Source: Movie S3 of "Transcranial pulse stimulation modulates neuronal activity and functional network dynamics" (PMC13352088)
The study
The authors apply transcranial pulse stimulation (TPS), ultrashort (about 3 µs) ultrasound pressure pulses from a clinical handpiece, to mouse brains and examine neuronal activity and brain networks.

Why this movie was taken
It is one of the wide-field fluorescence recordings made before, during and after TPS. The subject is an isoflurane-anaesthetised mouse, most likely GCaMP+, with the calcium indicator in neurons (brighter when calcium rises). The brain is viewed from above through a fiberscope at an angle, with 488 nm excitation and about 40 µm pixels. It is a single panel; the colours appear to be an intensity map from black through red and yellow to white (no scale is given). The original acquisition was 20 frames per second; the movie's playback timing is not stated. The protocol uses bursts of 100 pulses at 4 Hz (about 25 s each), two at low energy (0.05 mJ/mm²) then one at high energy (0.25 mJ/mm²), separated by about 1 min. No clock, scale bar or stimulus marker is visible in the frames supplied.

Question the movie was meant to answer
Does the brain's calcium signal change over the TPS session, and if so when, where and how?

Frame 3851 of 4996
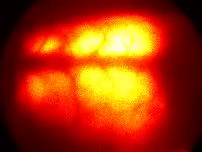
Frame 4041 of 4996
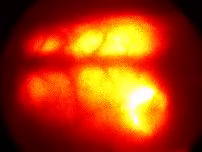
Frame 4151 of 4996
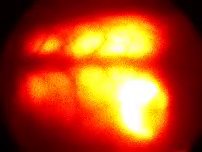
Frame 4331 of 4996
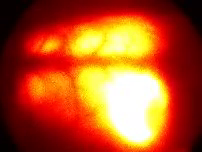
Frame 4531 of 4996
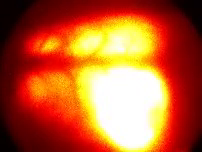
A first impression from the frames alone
The surge ignites as a ring with more than one hot spot around the focus, leaving the centre behind. Frames: at 3993 a very bright spot lies between the patch and the core, a second separate bright spot lies in the flank, and a dimmer rim closes the outer side. By 4041-4135 the inner parts have merged into an arc, while the centre is still the dimmest part of the zone. The outer rim reaches tissue that was barely visible at rest. Knowledge: a wave from a point source is expected to be strongest at its centre first. Inference: the centre may be stunned, injured, blood-covered or poor in indicator, with the surrounding shell pushed past threshold. Alternatively one point ignited and the wave ran round an unresponsive core.

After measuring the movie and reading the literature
Calcium wave's dark centre was dimmed beforehand
In one recording of a mouse brain under strong ultrasound pulses, the calcium wave looks as if it starts as a ring with a dark centre, but that centre had already lost about a quarter of its light before the wave appeared, so the ring look does not show that the wave began as a ring; where it truly began remains unsettled.

What I could not settle comes first: whether the calcium wave began in the middle of the dark patch, at its edge, or as a shell. With one colour channel, light returning to a dimmed patch cannot be told from calcium rising under it. Allowing the dimming to clear enough to explain all of the centre's early rise leaves a shell, and a small silent core lit by glow fits almost as well as an active one if glow spreads 4 pixels or more.

What is seen, in one event in one movie. In frames 3817-4051 a bright annulus surrounds a dimmer core. Two spots cross a 30% rise first, one sampled step apart, and a rim rises over tissue that is dim at rest. The core is not clipped until about 4150. So the reader's picture is right.

What the reader's ignition story lacks is the earlier history in numbers. From about frame 3610, as the rest of the brain brightens at the high-energy burst, a small patch loses light over one to four seconds (at 20 frames per second), to 0.73 of rest in its middle. Before that it was steady to 0.5%. The darkest point then stays put throughout the ring stage. The dimming alone sets a centre-to-ring ratio of 0.744, and 40 of 42 sampled frames during the wave's growth lie above it, the other two just below. Hence no extra lag of the centre is needed to produce the ring.

A single start inside the patch is the likeliest origin, at about 50%. Rise relative to each zone's own trough runs from centre to outside, and the first maximum is one place, 7 pixels off the darkest point. But larger absolute thresholds put the centre level with the ring or slightly later, and the dimming map is not a perfect fixed mask.

Other movies: 0 of 3 show a ring start, and only one of them has a wave. That one starts as a filled point, with a static dim spot some 20 pixels away from the start. The likely same mouse in another run shows neither patch nor wave.

Cause of the dimming is untested. Blood is inferred: it is known to absorb widefield fluorescence, and shock waves in rats raise blood volume and trigger depolarization.

The paper reports local start and spread, not ring or dimming, in the passages and figures examined. As evidence for ring ignition the finding is weak; the abrupt dimming merits a check.

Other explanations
1. Small unresponsive (stunned or injured) core, wave starting at its edge near (105,154) and running round it, core lit by glow: about 25%. For: eccentric first maximum; a silent core of r<5 px fits nearly as well if glow spreads 4 px or more; rise toward the centre is no larger than in neighbouring directions. Against: a core of r<8 px, close to the size of the patch, fits worse at every glow width tested.
2. Start as a shell or at several points, while the dimming clears in the middle: about 20%. For: assigning the centre's early rise to clearing leaves a shell with maximum at the reader's hot spot (97,148). Against: clearing alone fits poorly (R2 0.22-0.47); first rise is 99% of patch pixels with one maximum; the dim spot in the other movie did not clear over about 450 frames (another recording, so weak). Two separate starts: the number of components depends on threshold and reference; with rise >0.1 from 3780 the first is (107,143).
3. Movement, saturation, compression: about 5%. Against: local dimming while the rest brightens, no clipping, steady pre-burst ratio.

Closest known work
Nearest: PMC3885400 (opened, passages): a laser shock wave through the rat skull triggers spreading depolarization; blood volume is raised for about 4 min; dural bleeding in some cases; waves at 2.0-2.4 mm/min. Same: pressure pulse, depolarization, more haemoglobin soon after. Differs: reflectance, no calcium signal, and no dim patch over the wave's origin in the passages read.
PMC13352088 (source; passages and all figures): same movie; local start and spread, no dimming or ring.
PMC12119086 (opened, passages): blood absorption alters cortical fluorescence by amounts comparable to activity sensors; the mechanism proposed here, without shock waves.
PMC11782206 (opened, passages): cortical impact with widefield GCaMP, activation at the injury then a travelling wave; notes dural blood seepage can obscure the view.
PMC7393358, PMC7647397 (not opened, abstracts only): uneven depolarization spread; scatter in widefield GCaMP.
Left as new: one case of abrupt focal dimming where a pulse-evoked wave then appears, which makes a ring of it.

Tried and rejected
Fixed dF/F0 threshold from rest: makes the centre last because it starts below rest. Absolute dF from rest: contaminated by burst-wide brightening. Dividing by a fixed dimming map as proof: weakened, it assumes no clearing and its fine pattern fails. Forward model and clearing test: run, not decisive (a check's output was cut, so the clearing part was rerun as 36). Late frames: clipped around the patch, not used. Speed in mm/min: not claimed, movie pixel scale uncertain.

